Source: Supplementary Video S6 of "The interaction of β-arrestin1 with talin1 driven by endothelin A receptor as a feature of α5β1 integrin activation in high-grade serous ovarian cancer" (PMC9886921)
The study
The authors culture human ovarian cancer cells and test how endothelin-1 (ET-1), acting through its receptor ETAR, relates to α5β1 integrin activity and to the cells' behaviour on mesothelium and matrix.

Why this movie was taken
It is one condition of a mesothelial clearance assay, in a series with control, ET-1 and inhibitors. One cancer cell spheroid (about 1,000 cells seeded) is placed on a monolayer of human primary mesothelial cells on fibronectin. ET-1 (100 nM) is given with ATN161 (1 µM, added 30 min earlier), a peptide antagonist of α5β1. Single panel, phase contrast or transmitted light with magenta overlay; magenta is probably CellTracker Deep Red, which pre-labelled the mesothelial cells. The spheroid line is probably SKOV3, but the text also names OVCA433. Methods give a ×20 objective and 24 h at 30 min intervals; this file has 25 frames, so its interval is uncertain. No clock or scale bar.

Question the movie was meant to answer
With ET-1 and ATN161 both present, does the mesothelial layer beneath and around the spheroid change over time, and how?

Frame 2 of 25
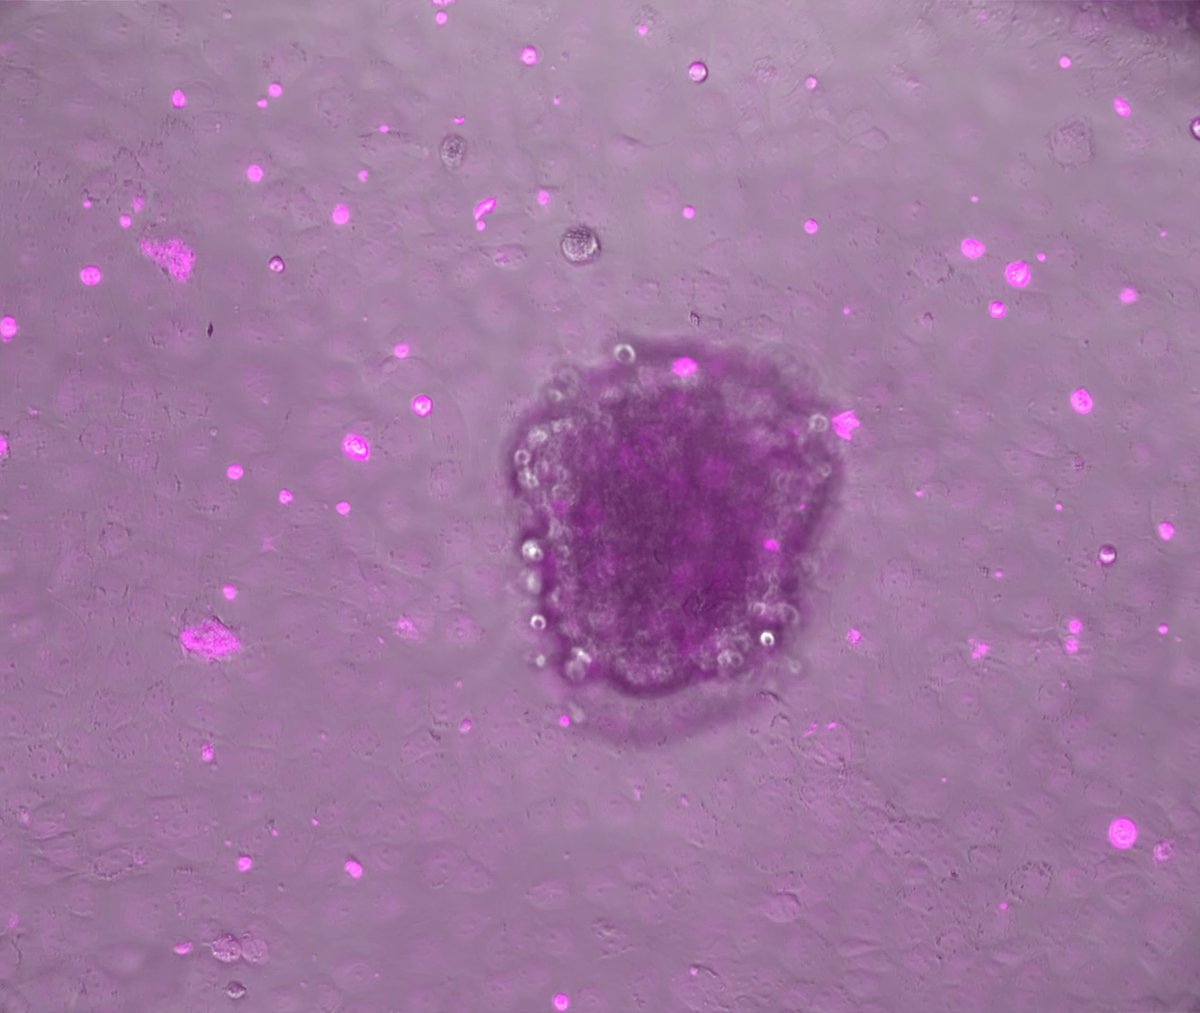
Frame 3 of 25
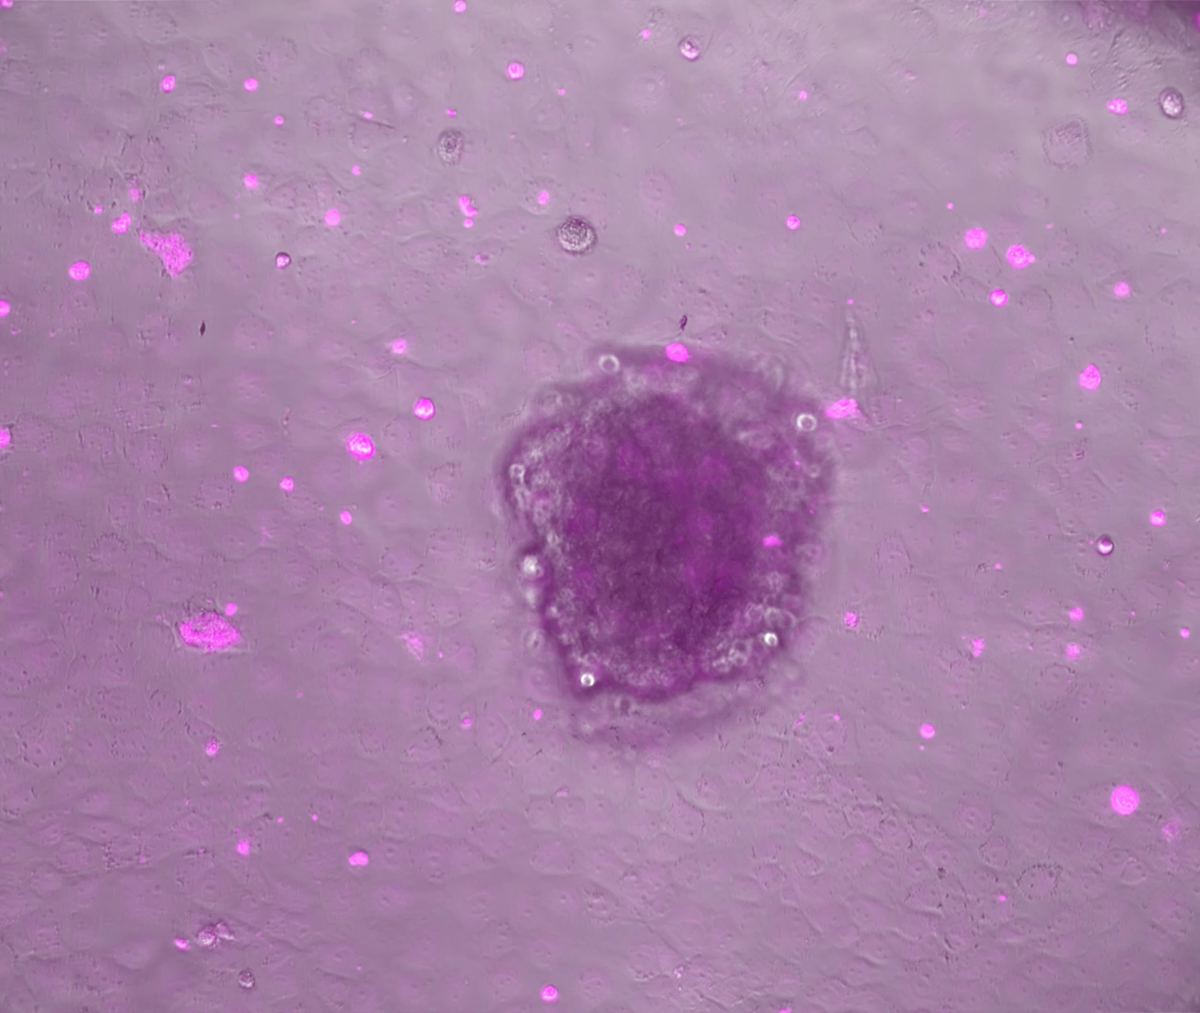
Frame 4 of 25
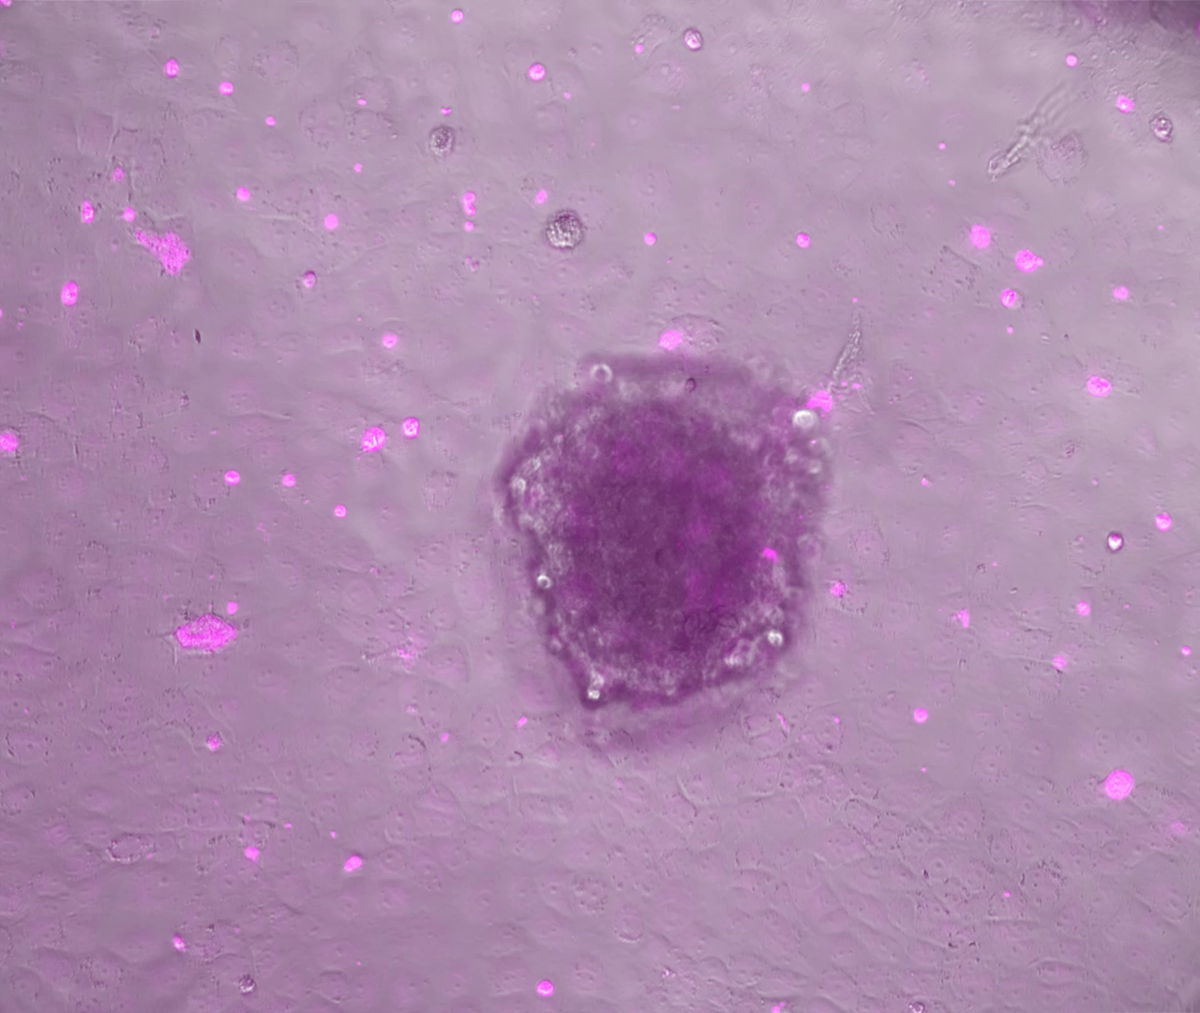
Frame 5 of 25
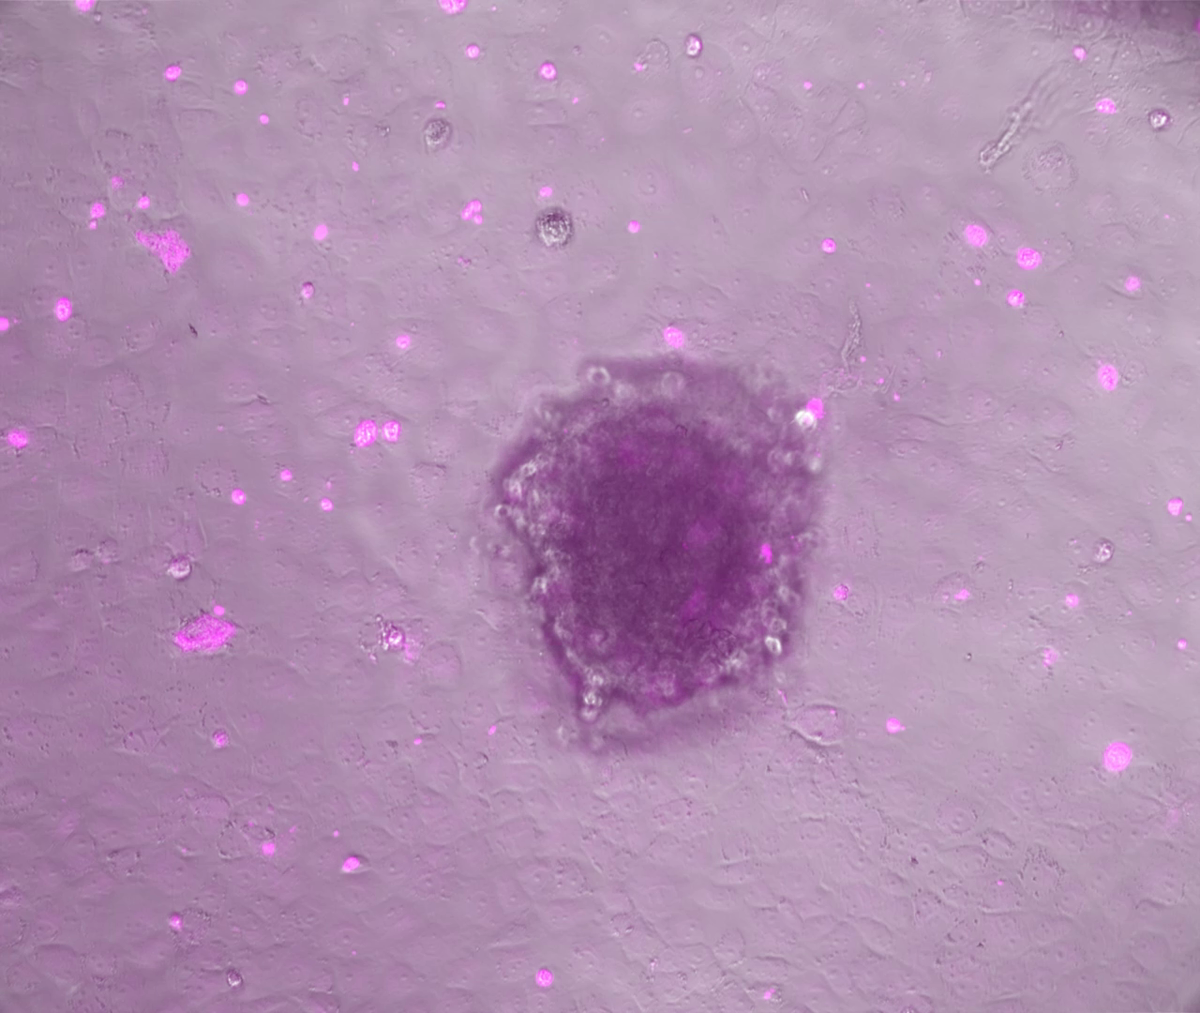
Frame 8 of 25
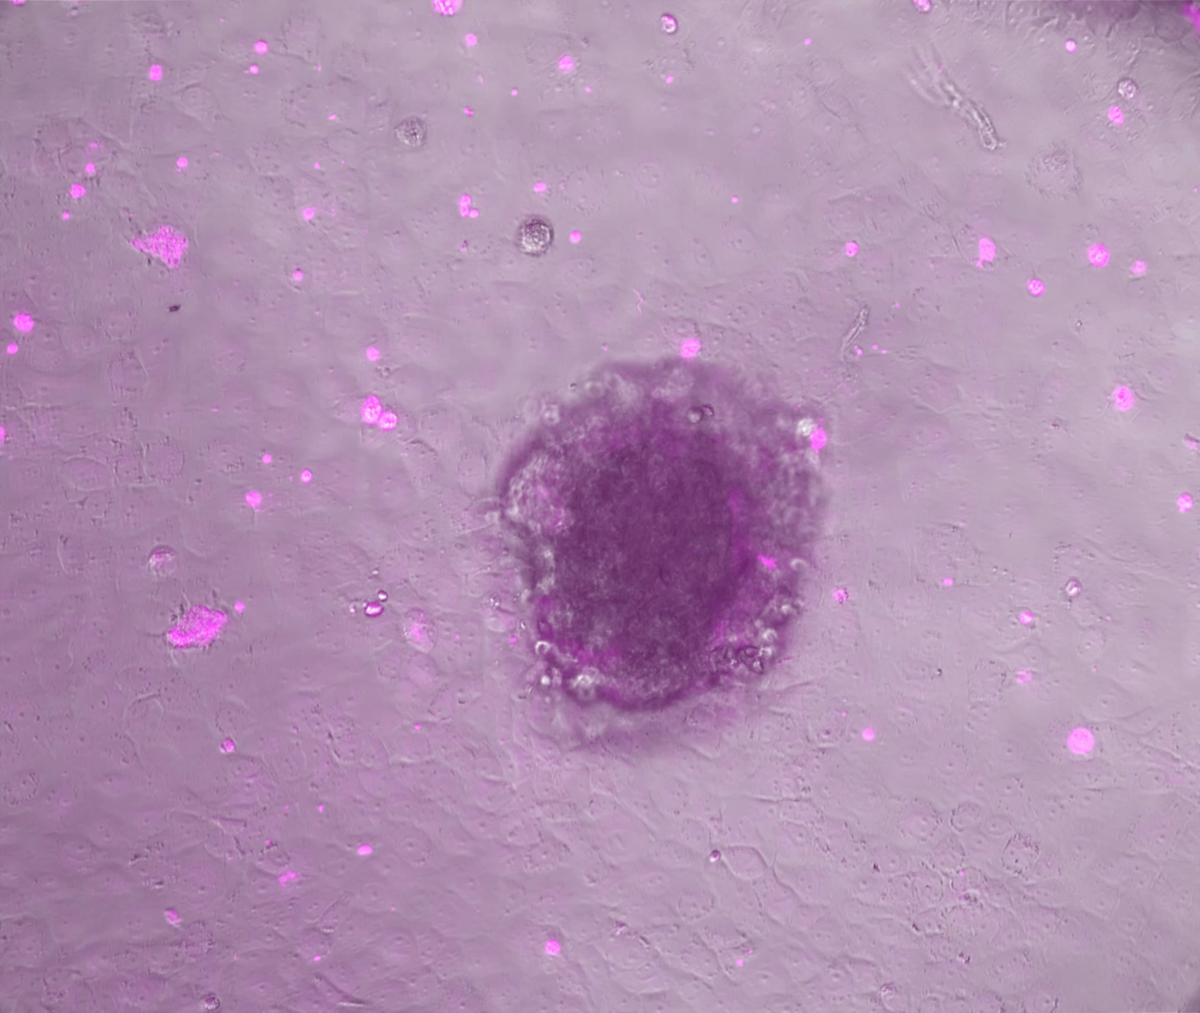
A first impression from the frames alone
The opening nucleates, grows, becomes rounder and stops inside the spheroid border. Seen: one patch grows to about half of the footprint by frame 14, its inward-projecting cells draw back, and it then changes little with a labelled collar around it. Inference: this resembles hole growth in a sheet under tension, with arrest when crowded collar cells balance the outward force. A contractile margin could explain the rounding. Fading ETAR drive, limited α5β1 signalling or the limit of cancer-cell contact could equally set the stopping size. The arrest may therefore say more than the final area.

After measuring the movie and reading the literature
Mesothelial hole slows but keeps growing
In one movie, a gap opens in the lining cell layer under a cancer cell cluster, grows fast, then widens more slowly with a smoother edge, but it does not stop at a fixed distance from the cluster's border, and what slows it was not tested.

The cause of the slowdown was not tested and cannot be from these files; the kinetics rest on one hole in one movie. The full pattern recurs in 0 of the 5 other movies opened.

With ET-1 and the alpha5beta1 antagonist ATN161 both present, the mesothelial layer opens beneath the spheroid. After the overlay is unmixed, frame 1 shows labelled cells across the footprint apart from lower-left bare patches that soon fill in; by frame 2 a dark patch has opened near the centre. It grows from about 6,500 to 47,000 px by frame 14, half of the spheroid's current area. The first reader saw this correctly, and fading does not explain it: contrast is maintained over frames 11-23.

The claimed stop is not upheld. Growth slows about 6.5-fold, but stays above zero after frame 14 (754 +/- 270 px per frame; 588 +/- 340 in the reader's own window). Five of six threshold settings agree and the strictest does not. A saturating curve beats a hard plateau. A pause at frames 14-19 is weakened by jitter of about 2,000 px. The spheroid contracts by 13%, which helps narrow the hole-to-border gap from 56 to about 40 px.

Rounding is half right. Circularity rises from 0.73 to 0.93, but holes of similar size in ET-1 and control are similarly circular, so size explains most of it. Lobes on the margin peak at frame 14 and nearly halve by frame 19, fitting the inward-projecting cells drawing back, though late.

A label-rich rim is present. It does not build up as growth slows, and the summed label around the hole falls, so a steadily crowding collar is not supported. Displacement, death and fading of the cells were not separated.

Control (1 movie) slows well inside its footprint, late, while secondary holes open. In ET-1 (1 movie) holes merge and by eye reach the border. The paper's ET-1 range reaches about 1.9 spheroid areas. I still favour contact limit with spheroid compaction, but only at about 0.45.

The paper outlines and plots the 24 h opening for this condition (Fig. 6C); its value is close to the line in the ET-1 box and carries no significance bracket, so inhibition by ATN161 rests weakly on this panel. Supplementary Fig. 7 adds endpoints. Supplementary Fig. 5 was not opened. What is left as new is a modest time course.

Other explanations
1. Arrest when a crowded collar balances the outward force (first reader). For: bright rim; pause and lobe retraction at f14-19. Against: growth resumes (1070 +/- 420 px/frame), the gap shrinks, and rim and summed label do not build up as the hole slows. About 0.15.
2. Contractile margin rounding the hole. For: lobe loss; a smooth bright edge in CTR too. Against: a purse-string would tend to close the hole; overall absolute roughness is unchanged; no actin or myosin imaged. About 0.2 as a contributor.
3. Fading ETAR drive or limited alpha5beta1 signalling. Against: the CTR hole also slows without ET-1. Cannot be separated here. About 0.15.
4. Intrinsic limit of the sheet (local density, neighbouring holes relieving tension), as CTR would suggest. Untested. About 0.2.
5. Label fading or display artefact. Against: contrast is maintained over f11-23. Below 0.05.
6. Segmentation noise makes the pause. Area jitters by about 2k px between frames, and f14 is a high value. About 0.3, for the pause only.

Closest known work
Nearest: the source paper PMC9886921 (opened in passages): same assay and endpoint hole; left as new is only the time course and outline of one hole. PMC12110144 (opened in passages): clearance by endometriotic and ovarian spheroids; larger spheroids clear a smaller share of their own area; 0 and 24 h endpoints, no hole kinetics in the passages read. PMC9842900 (opened in passages): BCAM spheroids open gaps in a labelled mesothelial layer; 48 h endpoint. PMC8337086 (opened in passages): mesothelial retraction under cancer cells, modulated by topological defects; no stopping rule in the passages read. PMC5490010 (abstract in search only): myosin-loaded rim limits transendothelial tunnels, a single-cell analogue. PMC11525174, PMC13469578 (abstracts in search only): rupture and holes in monolayers, no spheroid. The earlier integrin-talin-myosin clearance work cited in the introduction was not found in the searchable set, so its kinetics were not checked.

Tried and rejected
Raw red and green channels and the plain magenta difference hide or blur the hole in the spheroid shadow. The first segmentation returned nothing. Simple thresholds leaked between cells in f1-5 and nibbled the late margin; their circularity was noisy (0.30-0.56 after f6) and does not by itself show the smooth rise, so only contour-fit circularity is used, which is itself smoothed by construction. Automatic hole masks for other movies mostly picked inter-cell darkness and were discarded. Seeded contours escaped in ET-1 and late CTR; with limited radius they hold by eye for CTR and for ET-1 to about file frame 66, and later ET-1 contours escape, so the printed ET-1 second-half slope is ignored and late ET-1 is judged by eye. CTR's overall second-half slope (890 px per step) is not lower than its first half (741); its slowing is visible only in the last seven or so sampled images. ET-1, CTR and Y27632+ET-1 files repeat frames; nearly all repeats were dropped. The claim in my first version that displaced cells gather as a rim was weakened: summed label around the hole falls.

